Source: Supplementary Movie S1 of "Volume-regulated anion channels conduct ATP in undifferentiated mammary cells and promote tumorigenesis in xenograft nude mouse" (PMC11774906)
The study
The authors use real-time luminescence imaging to follow extracellular ATP in human breast cell lines and in primary cultured mouse mammary cells when the medium is made hypotonic, and under other treatments.

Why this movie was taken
It is part of the basic description of the response in an untreated breast cell line, MDA-MB231 (breast adenocarcinoma), cultured on collagen gel and given 30% hypotonic medium (70% osmolality, 218 mosm). Luciferin-luciferase in the medium emits light where ATP is present. One panel shows the field as a tilted 3D intensity profile: height and colour both represent luminescence, not cell shape. Images were acquired at 2 Hz (500 ms exposure), usually smoothed by averaging six images. The printed clock runs from 00:00 to 10:00, apparently min:s. The moment of the medium change is not marked in the frames supplied; no scale bar is visible in them.

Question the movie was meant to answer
Does ATP luminescence change during hypotonic stress, and if so, when, where and with what spatial pattern?

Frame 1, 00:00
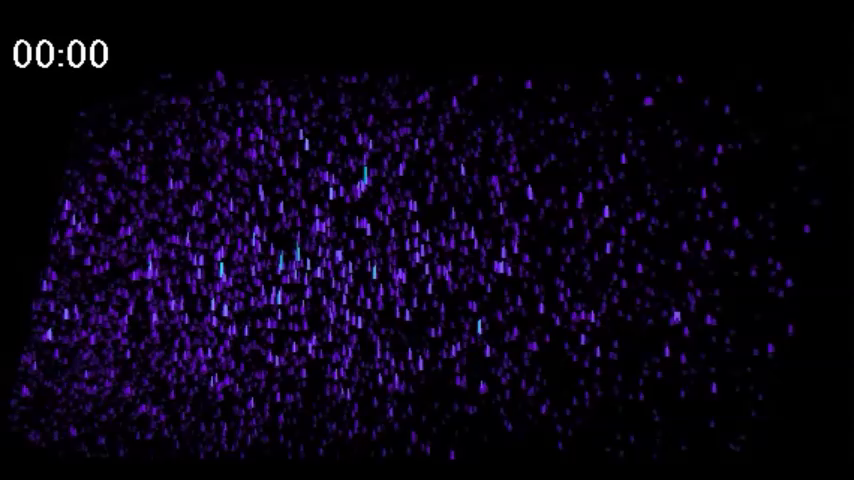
The breast cancer cells here, probably MDA-MB231 on collagen gel, hold millimolar ATP inside, while ATP outside is normally kept very low by surface ectonucleotidases and diffusion. When the medium becomes hypotonic, water enters faster than solutes can leave, so the cells swell and stretch their membrane and cortex. In other cells, swelling can release ATP through anion channels such as LRRC8 (VRAC) or maxi-anion channels, through pannexin or connexin hemichannels, by exocytosis, or by lysis. Released ATP can then act on P2 receptors of the same cell and its neighbours, raising calcium and helping volume recovery. Luciferase in the bath uses ATP to make light, so a peak reports ATP outside cells, not cell height, and its spread mixes release with diffusion and breakdown.

At this moment the culture shows no organised ATP release: the luminescence is a low field of tiny, scattered spikes, with a few taller ones and no broad mound or cell-sized plume. Much of this is probably photon and camera noise over a small basal signal, so single spikes should not be read as releasing cells. Their greater density on one side could reflect uneven ATP, cells or light collection. I take this as the provisional baseline, although the moment of medium change is unmarked.

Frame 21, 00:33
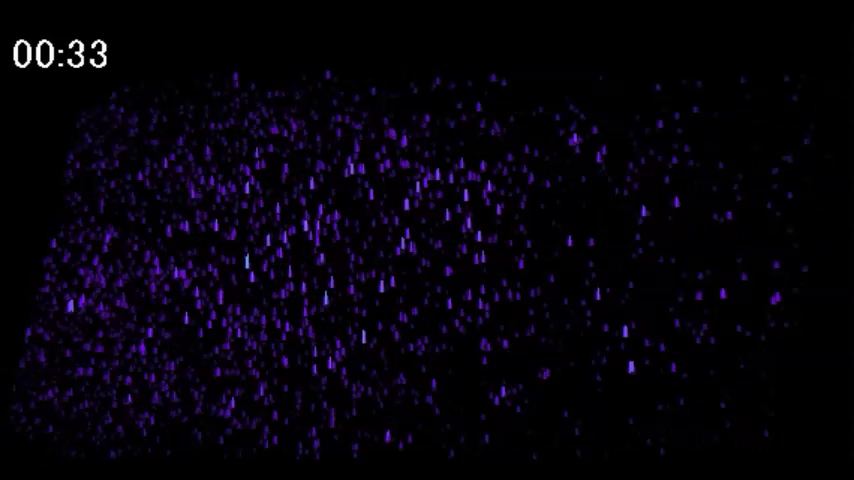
The cells still show no organised ATP release. From 00:00 to about 00:27 the luminescence stays low and the tall spikes keep changing position, which supports reading them as photon and camera noise rather than releasing cells. The denser side stays denser, so that unevenness is real, whether it comes from basal ATP, cell density or light collection.

Between 00:27 and 00:33 the signal drops across the whole field in two successive steps, at 00:30 and 00:33, to roughly half, and this exceeds the earlier flicker. Ectonucleotidases would probably clear ATP more gradually, and cells would be unlikely to stop basal release together within six seconds. A more likely guess is a change in the bath. In earlier luminescence imaging of these breast lines, new medium was drawn through a small chamber over about 30 seconds [PMC8401269]; such an exchange would carry basal ATP away from the cells. If so, swelling may be about to begin, but the drop alone does not show what was added, and a disturbed light path would also dim the field.

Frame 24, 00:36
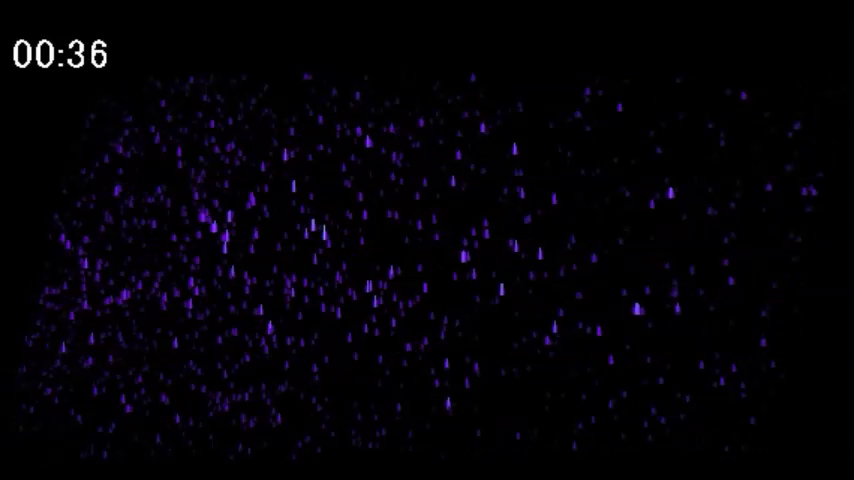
The cells still show no organised ATP release; instead, the light from ATP outside them halves again within about three seconds, to roughly a quarter of its level before 00:30. Spikes thin out in similar proportion on both sides of the field, so the formerly denser side still holds more of them. The few tall spikes sit in new places, so they remain poor evidence for releasing cells.

A steady fall over three successive images is more than a one-point fluctuation, and it strengthens the guess that the bath is being exchanged. Diluting ATP and reagent with about 30% extra volume would leave roughly half the light, so the deeper loss fits better if most of the old medium, and the basal ATP in it, is washed away. In earlier work with this kind of imaging the perfusate itself carried luciferin-luciferase [PMC8401269]; if that holds here, the dimming mainly reports lost ATP. Lower salt alone usually helps luciferase, so it is a poor explanation. A shifted light path remains possible. If this is the hypotonic medium arriving, water is probably just beginning to enter the cells, and any swelling-triggered release has yet to become visible.

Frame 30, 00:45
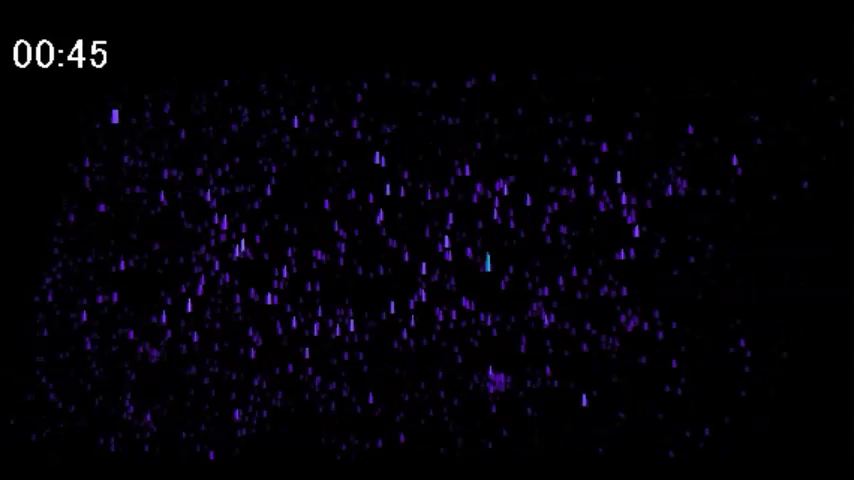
The cells may be starting to release ATP, though the evidence is still thin. Luminescence keeps falling to about a fifth of its starting level at 00:42, then turns upward by 00:45, mainly across the middle of the field, while still at only about a third of the starting level. A compact patch of adjoining spikes appears near the front edge where there was none three seconds earlier, about three times as densely lit as its surroundings. Photon noise should strike isolated points, so neighbours rising together make this the first plausible local ATP source, perhaps one cell or a small group. If fresh medium began to arrive near 00:30, about 15 seconds of swelling could be enough to open channels or damage a fragile cell, and the patch cannot distinguish these.

The wider recovery could equally be mixing that carries ATP and luciferase back over the cells. The outer part of the formerly denser side does not share in it, so fixed cell density or light collection alone now looks less likely than a mobile pool of ATP or reagent. Release would be supported if the patch persists, grows or spreads.

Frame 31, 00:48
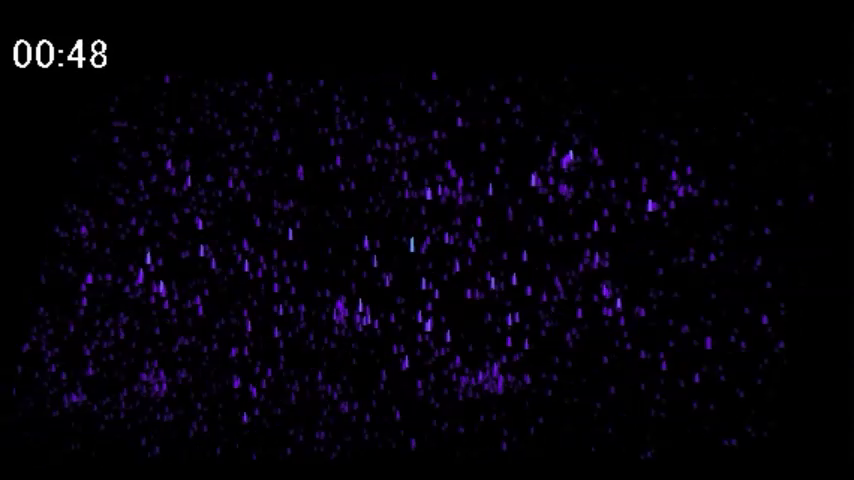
A few separate cells or small groups now appear to be releasing ATP, which strengthens the tentative reading at 00:45. The patch near the front edge has persisted and widened over three seconds without becoming much taller, as expected if ATP keeps leaking out while diffusing away. New loose clusters of neighbouring spikes have appeared far from it: toward the back, near the centre and in the front corner. Bath mixing may still contribute, but it does not readily explain several compact patches, one of them staying put. The tallest isolated spikes have moved again and remain probable noise.

Because the new sites are scattered rather than fringing the first patch, they probably reflect cells responding independently to shared swelling, each with its own threshold, rather than a wave of ATP-triggered release. The low signal suggests modest efflux, but cannot separate channels, exocytosis or minor membrane damage. The newer, fainter clusters still need to persist.

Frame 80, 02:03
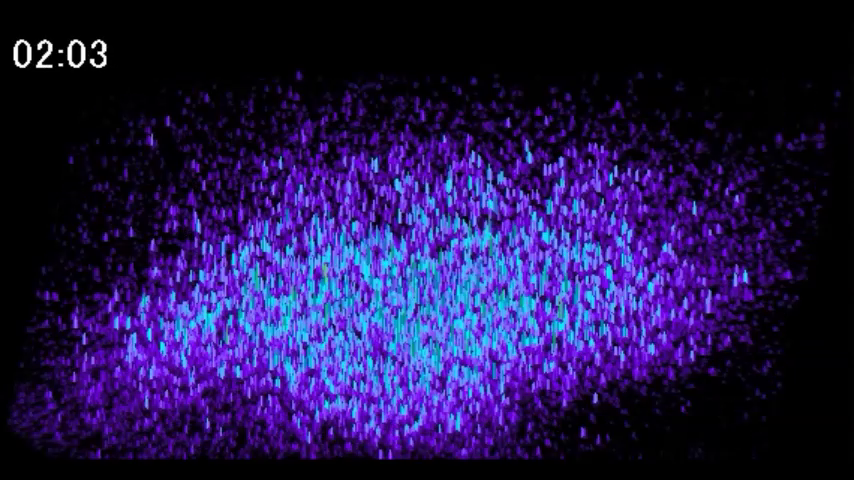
The cells have now passed from local signals to a broad, sustained release of ATP. The patch near the front edge stays in place until at least 01:15 before the general rise swallows it, and another appears at the front corner of the formerly denser side at 00:51, spreads, and fades by about 01:09; these behave like local sources, whereas the clusters near the centre and back were lost within seconds. Meanwhile ATP outside the cells climbs without a pause: luminescence regains its starting level by about 01:09, roughly doubles every 15 seconds from 01:00 to 01:30, and forms a broad central mound about seven times the starting level in display units by 02:03. Remixing of old bath should only restore the baseline, so net ATP release fits better.

If fresh medium began to arrive near 00:30, the accelerating rise over the next minute suits progressive swelling and gradual opening of a release pathway. In these breast lines, slowly rising, diffuse release under hypotonic stress was largely lost after LRRC8A knockdown [PMC8401269], which makes VRAC a good candidate here, untested in this movie. The local patches stay low, and no tall plume appears, which argues against lysis of a few cells as the main source. The mound rises over most of its width together with no travelling front, so many cells probably release at once while diffusion blurs their outlines. Its dim margins could reflect fewer cells or poorer light collection.

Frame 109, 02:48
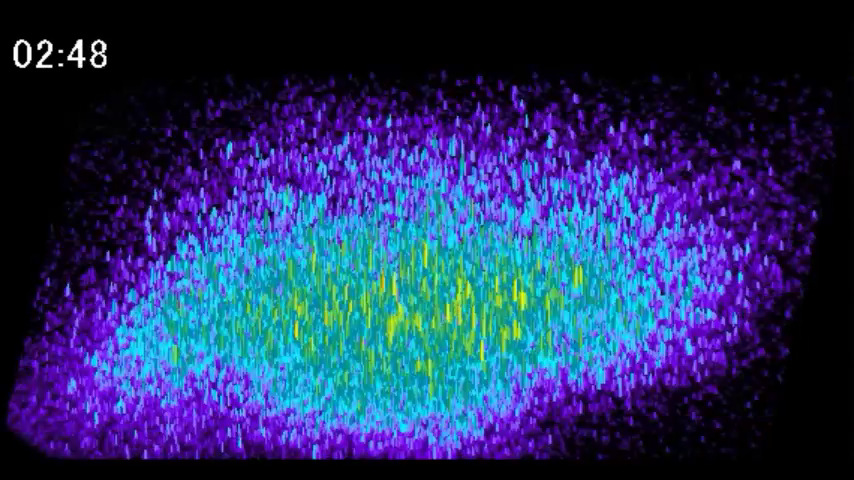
The cells are still putting out ATP faster than ectonucleotidases and diffusion remove it. Luminescence climbs throughout 02:03 to 02:48 with no plateau, roughly doubling over the interval in display units. The climb is near its steepest at about 02:00 and only a little gentler by 02:48. Such a sustained rise is hard to explain by one brief burst and implies efflux that stays above loss, without showing that efflux itself is growing. Release channels held open by swelling would explain this; ongoing exocytosis or ATP-triggered further release through P2 receptors remain possible.

The mound gains height mainly at its centre while its bright area widens on most sides. That widening need not be a travelling wave, because raising the whole profile also pushes its visible edge outward. The tallest peaks keep shifting, so they are probably photon noise on a stronger signal, and no lasting plume suggests lysis. Diffusion could blur neighbouring sources within seconds. The front margin away from the mound stays dim, so fixed cell density or light collection may also shape this dome.

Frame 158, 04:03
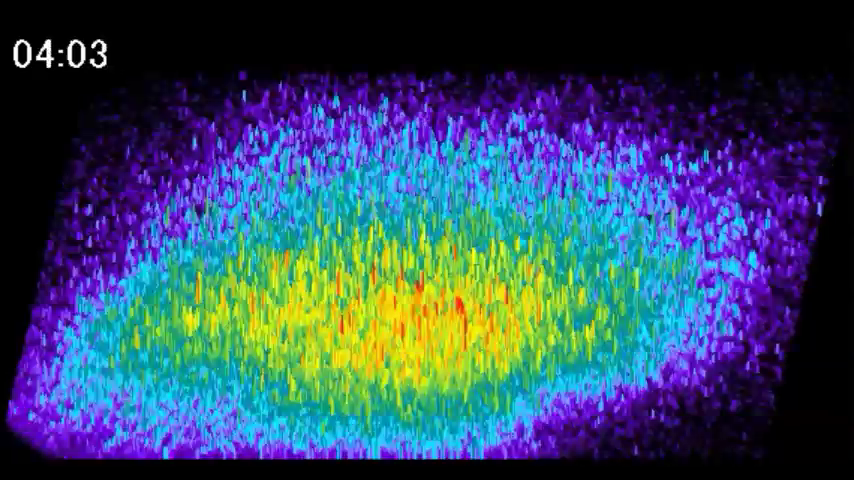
The cells are still releasing ATP faster than it is removed, but the gap is narrowing. Luminescence climbs throughout 02:48 to 04:03, yet each successive quarter-minute adds less, and by 04:03 the rate of gain is little more than half that at 02:48. The slowing is gradual and field-wide rather than a sudden break, and no plateau is reached. It would fit ectonucleotidases and diffusion catching up with steady efflux, or release channels starting to close as cells regain volume, which this signal cannot show. Because colour and height are display values, a compressive scale could exaggerate the slowing.

The mound keeps its outline as it brightens, with no travelling front and no lasting plume, so shared release still fits better than relay or lysis of a few cells. A small compact patch at the front margin at 03:24 appears in a single image and leaves no diffusing halo, so it is poor evidence for a lysing cell. Over minutes ATP can diffuse hundreds of micrometres; the persistently dim front corner therefore probably reflects uneven light collection or sustained differences in cell supply.

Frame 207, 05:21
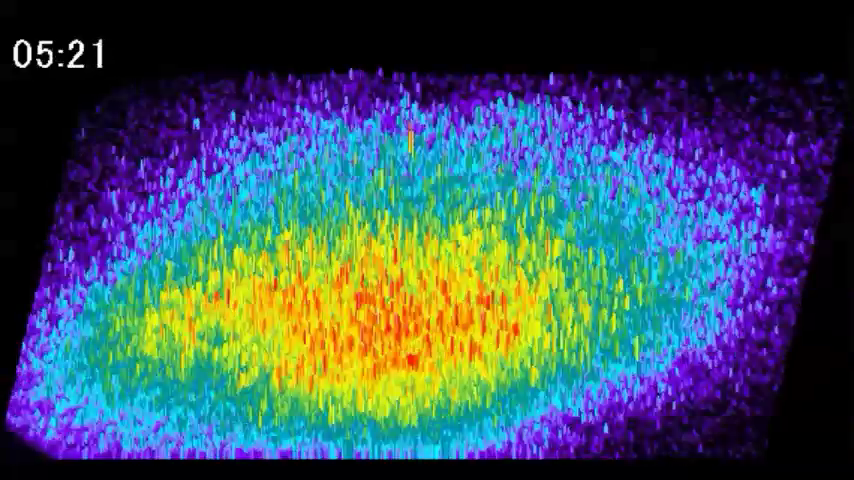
The cells go on releasing ATP faster than it is lost through the whole of 04:03 to 05:21, ever more slowly but without yet reaching a plateau. Luminescence over the centre and the side lobe still rises clearly between 04:54 and 05:21, beyond the flicker, though the rate of gain by 05:21 is less than half that at 04:03. Efflux and loss are therefore approaching balance. Loss of luciferase activity, for example by product inhibition, could also flatten the light, and waning efflux would look similar.

The rise is no longer even. The side lobe, toward the side that was denser at the start, gains about 15% in display units, while the opposite flank gains only about 5% and has nearly levelled. Cells there may be slowing their release first, or the bath may be carrying ATP slowly across the field. The margins fill in without a travelling front, and the notch beside the side lobe persists. Diffusion alone should smooth such a notch, so cell supply there is probably uneven, or light collection is. The isolated tall spike near the back at 05:21 has no raised neighbours and appears only once, so it is probably noise rather than a lysing cell.

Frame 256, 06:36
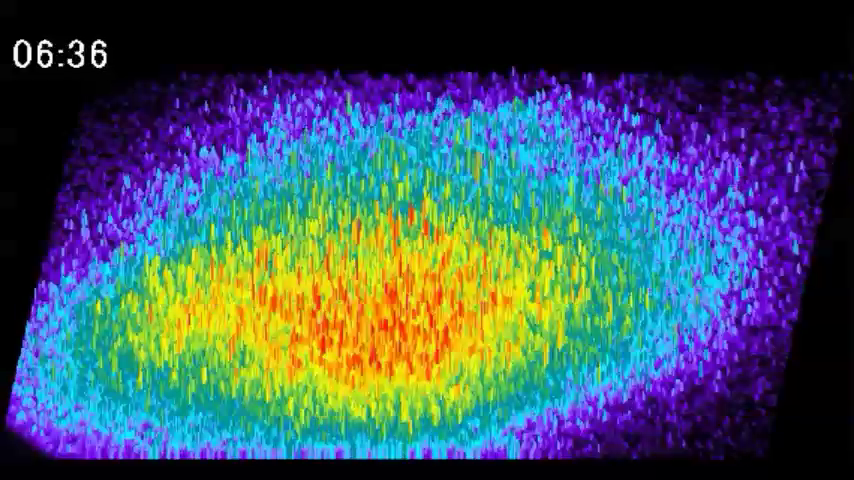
The cells reach a plateau in extracellular ATP during this interval. From 05:21 luminescence over the centre creeps up slightly to about 06:00, then changes no more than it flickers to 06:36, so the level centre has lasted about half a minute.

The simplest reading is that efflux through a swelling-activated pathway, already slowing or still steady, is matched by ectonucleotidases and diffusion. A held level does not prove continuing efflux: if removal is slow in this still bath, release could have nearly stopped. Waning luciferase activity could also hide a slow rise.

The plateau is not uniform. While the centre holds, the flank away from the side lobe already eases by a few percent, the side lobe still gains a little, and the outer back margins brighten more clearly. ATP spreading outward, slow bath drift, or cells that stop at different times could each produce this. The dome's persistence would favour continuing local supply, since diffusion should flatten a stranded pool, but uneven light collection could preserve it too. No travelling front or lasting plume appears, so neither relay nor fresh lysis gains support. A later fall would show loss overtaking release, or the reporter failing.

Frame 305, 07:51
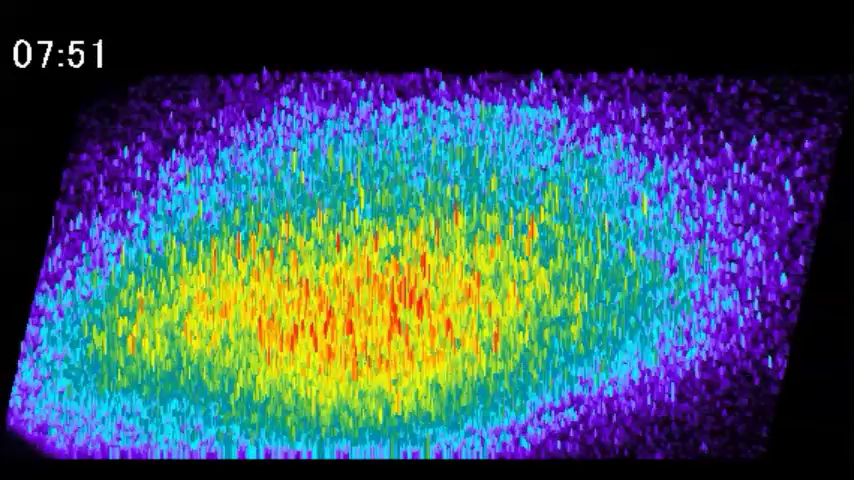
The cells' ATP release is now falling slightly behind removal: the plateau gives way to a shallow decline over the centre. Luminescence there holds to about 06:48, eases by 07:00–07:15, and keeps easing to about 5% below its plateau in display units by 07:51. Each step is close to the flicker, but the direction is consistent.

The field does not decline evenly. The flank away from the side lobe loses more than the lobe does, while the outer back margins, including that beside the lobe, still brighten by about a tenth until about 07:30. Gain at the edges during central loss fits ATP spreading outward, or drifting with the bath, as efflux wanes; it also means that uniform loss of luciferase activity cannot be the whole explanation. Release channels may be closing as cells recover volume, with ectonucleotidases clearing what remains, but neither is shown.

With the centre still far above the starting level, ATP is clearly not being cleared quickly without replacement: either the cells still leak ATP, or removal in this still bath is slow.

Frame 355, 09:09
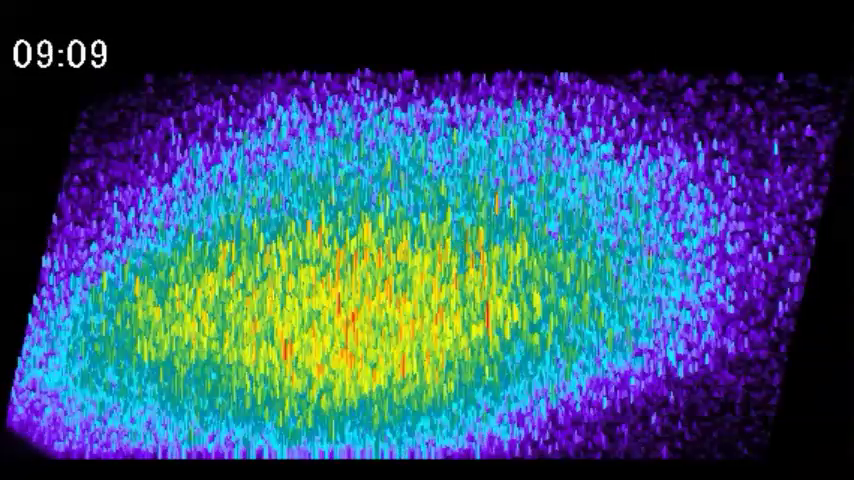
The cells' ATP release has now fallen clearly behind removal, which firms up the slow decline at 07:51. Luminescence over the centre eases through 08:18 and 08:42 to 09:09, losing about a tenth in display units, until only sparse high values remain. The loss is gradual, with no abrupt shut-off.

The decline is uneven. The centre and the flank away from the side lobe lose most, the lobe less, and the outer back margins neither brighten further nor fade. The brightest zone therefore keeps creeping toward the side that was densest at the start. A uniformly fading luciferase would lower all parts by the same proportion, so it cannot account for the pattern alone, although a compressed display scale and background light would mask small losses at the margins. Efflux that wanes earlier on one flank, or slow bath drift and outward spread that top up the margins, would fit better, with ectonucleotidases and escape upward removing the rest. Volume recovery closing swelling-activated channels would be one cause, but cell volume is not visible here. ATP remains well above the starting level, so recovery is far from complete.

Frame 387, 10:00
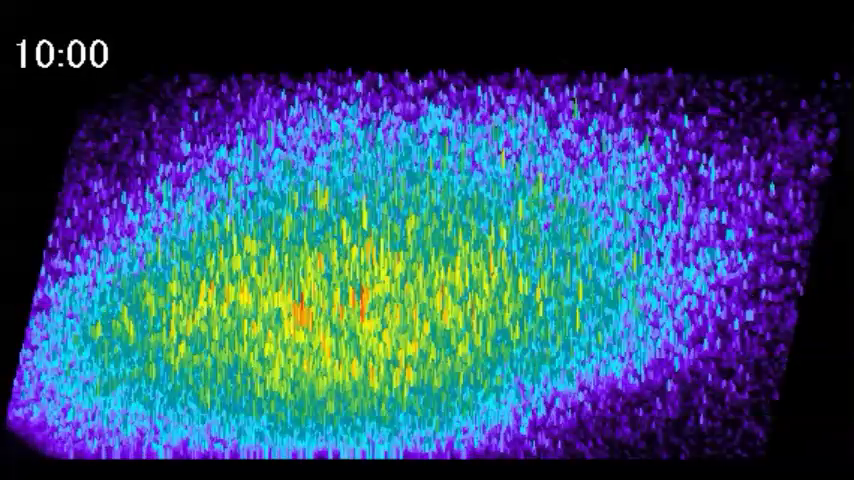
The cells' ATP release keeps falling behind removal to the end of the recording. Over the centre, luminescence thins gradually from 09:09 through 09:33 and on to 09:51–10:00, when high values are scattered among intermediate ones, but it remains far above the starting level. A small knot of adjoining high values at 10:00 appears only once, so it is not evidence of a newly releasing or lysing cell.

The outer back margins still change little while the centre and the flank away from the side lobe fade, so the uneven decline continues; waning efflux with ectonucleotidase breakdown, outward and upward escape, and perhaps bath drift fit this together, and fading luciferase could add to it.

Overall, ATP outside the cells rises broadly together over minutes, levels near 06:00, then declines slowly. The levelling is staggered: the flank away from the lobe peaks near 05:15, the centre near 06:00 and the lobe near 07:00, without a sharp travelling front. In other cells, regulatory volume decrease takes several minutes, so closing swelling-activated channels would suit this timing, but neither volume nor channel activity is shown, and the medium change near 00:30 remains inferred.

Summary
Hypotonic medium drives water into breast cancer cells. In other cells, swelling opens anion channels or hemichannels, or drives exocytosis, and ATP escapes to be broken down by ectonucleotidases or diffuse away. Luciferase light here reports the ATP outside the cells. From 00:00 to 00:27 the cells show only a low, noisy signal. Light falls from 00:30 to about a fifth at 00:42, probably because fresh medium washed basal ATP away. Compact patches then appear; one near the front edge lasts about 30 seconds and one at a front corner about 15 seconds. Meanwhile extracellular ATP climbs without a pause, regains its starting level by about 01:09, forms a broad dome by 02:03, and rises fastest near 02:00 and ever more slowly until about 06:00. The centre holds until about 06:48, then declines slowly, but remains far above the starting level at 10:00. The cells therefore probably release ATP together for minutes, after which removal slightly exceeds efflux. Volume recovery closing channels could explain the decline, but neither is shown, and fading luciferase could contribute.

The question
Partly answered. Luminescence clearly changes: compare the sparse signal at 00:00 and 00:45 with the domes at 02:48 and 06:36, and the partial decline at 10:00. The rise takes minutes and is one broad dome, highest centrally and weak at the margins; most of it reaches half its height within about ten seconds, so no travelling front is seen, nor any tall plume such as those in another recording from this study. The medium change is unmarked, but several other recordings of the study show a similar brief dip before their rise, which supports reading the dip as the exchange. If it began near 00:30, light turns upward about 15 seconds later and passes its starting level after about 40 seconds. In earlier work on these lines, slowly rising, diffuse release under hypotonic stress was largely lost after LRRC8A knockdown [PMC8401269]; this movie does not test that. Where the ATP originates is unresolved: no cells are visible, and diffusion and uneven light collection shape the profile. Without an isotonic medium-change control, the movie cannot separate hypotonicity from mechanical disturbance.

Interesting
1. The dome rises together but turns over unevenly. The flank away from the side that was denser at 00:00 peaks near 05:15, the centre near 06:00 and the opposite lobe near 07:00, so the brightest zone creeps toward the formerly denser side (compare 02:48, 06:36 and 10:00), and the back margins brighten until about 07:30 while the centre fades. Cells there may release later or longer, or the bath may drift; uniform luciferase fading would not do it. High confidence in the shift, low in the cause. Test: register luminescence to cell images and repeat with an isotonic change and an ATP standard.

2. The patches between 00:45 and about 01:15 precede the dome, and two persist in place. They could be low-threshold or damaged cells; mixing is less likely for these two. In lung A549 cells, single fragile cells lyse under hypotonic shock but usually supply under 1% of released ATP [PMC8307140]. Moderate confidence that they are local sources, low in the mechanism. Test: unsmoothed recording with a membrane-integrity dye.

3. ATP stays high for minutes with little loss, suggesting continued efflux or weak ectonucleotidase activity. Moderate confidence that loss is slow, low in why. Test: add an ectonucleotidase inhibitor such as ARL 67156, time the decay of an ATP pulse, and block LRRC8 channels or exocytosis during the plateau, checking that each drug spares luciferase.

